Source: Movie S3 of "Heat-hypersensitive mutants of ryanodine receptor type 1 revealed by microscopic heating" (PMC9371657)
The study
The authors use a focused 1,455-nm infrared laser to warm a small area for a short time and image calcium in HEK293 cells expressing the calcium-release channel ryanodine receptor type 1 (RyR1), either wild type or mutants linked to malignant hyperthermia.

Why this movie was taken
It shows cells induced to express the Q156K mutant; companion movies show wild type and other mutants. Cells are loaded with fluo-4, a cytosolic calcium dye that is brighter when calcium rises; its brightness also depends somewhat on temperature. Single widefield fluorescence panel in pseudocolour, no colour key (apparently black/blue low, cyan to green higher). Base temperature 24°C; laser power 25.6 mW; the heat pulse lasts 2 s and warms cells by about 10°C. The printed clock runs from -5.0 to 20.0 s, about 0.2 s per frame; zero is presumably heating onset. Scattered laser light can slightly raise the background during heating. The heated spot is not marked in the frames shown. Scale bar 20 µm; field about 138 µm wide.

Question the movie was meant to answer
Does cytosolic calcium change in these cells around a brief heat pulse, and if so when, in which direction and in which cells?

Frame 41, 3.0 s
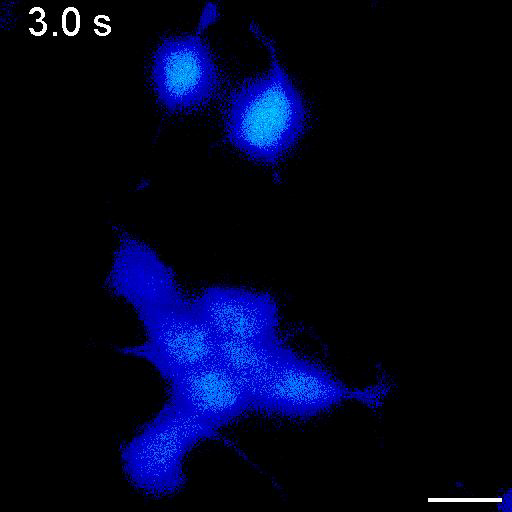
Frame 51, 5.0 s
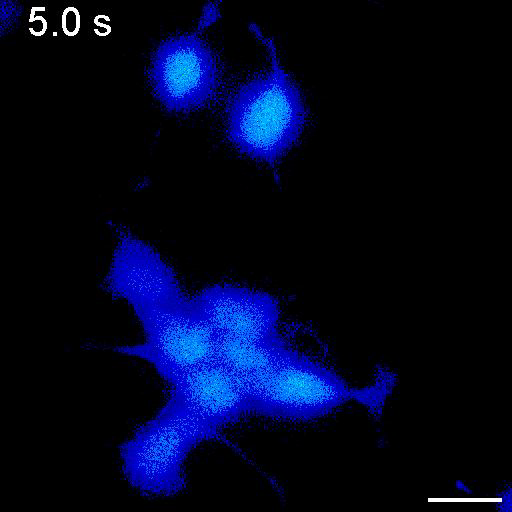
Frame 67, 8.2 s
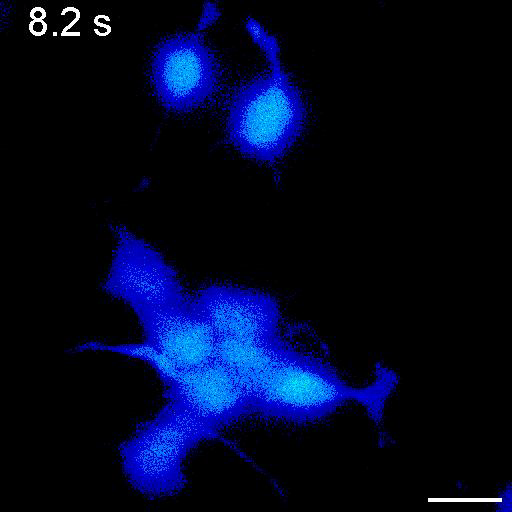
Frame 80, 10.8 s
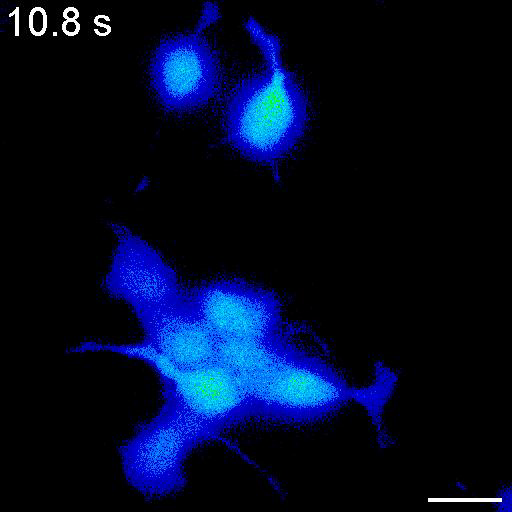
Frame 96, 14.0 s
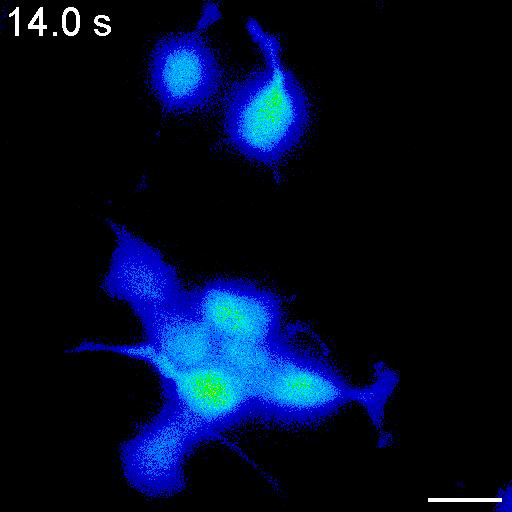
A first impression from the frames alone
Late calcium rises begin in thin processes and then invade the cell body. Seen: the left process and the strip leading to the lower-centre cell brighten from about 7.0-7.2 s, and that body climbs from about 8.4 s. The tapered cell's process brightens at about 7.6-8.2 s, its taper by 8.6-9 s, then its body, while the far process dims. Two separate cells share the same order. Established: a thin process has much membrane for its volume, and calcium-induced release can relay a wave. Inference: processes may act as initiation sites, through calcium entry, local IP3 receptors, or clustered ER with leaky RyR1. HEK293 cells have no known specialised site for this.

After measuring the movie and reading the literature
Calcium waves start in thin cell arms
In one movie, two of the three cells with a strong late calcium rise showed it first in a thin arm, five to six seconds after a brief heat pulse ended, and then sweeping through the cell body at about 9 micrometres per second.

What could not be tested comes first. There is one Q156K movie, no blockers or calcium-free medium under these conditions, and no sharper optics, so why these waves begin where they do, and through which channel, is unknown. The claim is about two cells.

Of nine cell bodies measured, three brighten strongly late. In two of those three the rise appears first in a thin process. In the isolated tapered cell, half-rise moves from 7.9 s in the outer process to 8.5-8.9 s in the taper and 9.4-10.7 s across the body; when the process had made 62% of its rise the upper body had made 2%. In the cluster, the left process reaches half-rise at about 7.4 s, its strip at 7.8-8.2 s and the lower-centre body at 9.1-10.1 s. The body fronts travel at about 9 µm/s and can be seen in difference maps. A cruder intensity scale keeps the order but shortens the lags, so the order is firmer than the speed.

Several results count against a general rule. The third and largest late rise, in the upper cluster cell, sweeps from one edge with no visible process. The left process leads from its middle, not demonstrably its tip. The right-hand cell's process leads by only one or two frames, and the fast Y523S bursts are body-first. In the left cell a diffusion-like law fits almost as well as a constant speed.

A propagating release wave remains the best explanation, because the front crosses the body and the body's rise is large for calcium leaking out of a thin process (inference). Heat need not have triggered it. Before heating the tapered cell's process was already high and its body rising, most at the far side, as if a similar event was already under way; heating cut that short. Unheated Q156K cells show such transients, as do cells given pulses below the response threshold, and the authors mention spontaneous oscillations.

The paper plots whole-cell values; I found no account of where in a cell these rises begin. Process-to-soma calcium signals are known in astrocytes. What is new is small: the same order in two RyR1-mutant HEK cells. A cheap test is to count starting sites in the authors' unheated and heated Q156K recordings, then add ryanodine, an IP3-receptor blocker and calcium-free medium.

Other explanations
1. Chance site: waves start at any edge and two happened to be in processes. About 45%; not exclusive with a wave. For: n = 2 of 3, and the upper cell's wave starts at an edge with no visible process. Against: nothing decisive.

2. Cell-wide entry or leak filling thin parts first, without a wave: about 12%. For: surface-to-volume; the left process ramps slowly from about 3 s. Against: front moving across the body itself.

3. Passive diffusion from process to body: about 7%. For: distance-squared fit nearly as good in the left cell. Against: body amplitude, tiny process volume (inference).

4. Left process belongs to a neighbouring cell: about 15%, that cell only. For: crowded widefield cluster. Against: continuous strip and front. The isolated tapered cell escapes this.

5. Display, threshold or blur artefact: about 3% for the order (two scales agree, a shared-time-course simulation gives no early process). The size of the lag and the speed do depend on the scale.

6. Residual heat gradient: under 3%; the laser had been off over 5 s.

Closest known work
Nearest opened: PMC11089000 (passages read): calcium signals in hippocampal astrocytes start in fine distal processes and reach the soma over seconds, conditionally, with some failing. Same: order and time scale. Different: astrocytes in the living mouse, noradrenaline-gated, averaged delay maps. What is left as new: the order in two mutant-RyR1 HEK293 cells after a heat pulse.

PMC7253181 (passages): IP3-evoked global signals in HEK293; says such signals may appear as waves; no process origin in passages read.

PMC4482644 (passages): RyR1 mutants in HEK293, whole-cell ROIs, no caffeine-free oscillations.

PMC9371657 (source, passages and figures): same cells as whole-cell traces.

Abstracts only: PMC5968115 (RyR3 in oligodendrocyte progenitor processes); PMC5702060 and PMC8302619 (fixed IP3-receptor release sites).

From memory, unchecked: neurite-first waves in neuroblastoma cells explained by geometry. Ten searches found no report of process-first waves in RyR1-expressing HEK cells; the search covers titles and abstracts only.

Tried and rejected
Display artefact as the source of the order. Repetition in S1, S2, S4: none usable, S4 body-first. WT tapered cell in S1: only falls, no later rise by 10 s. Right-hand cell as a third example: lead too small. Upper cluster cell as a third example: edge-first but no visible process, so counted against. 'Starts at the tip' for the left process: earliest half-rise is mid-process. Simple heat-evoked burst as sole cause: weakened by pre-heat activity and by late rises at sub-threshold heating and without heating.

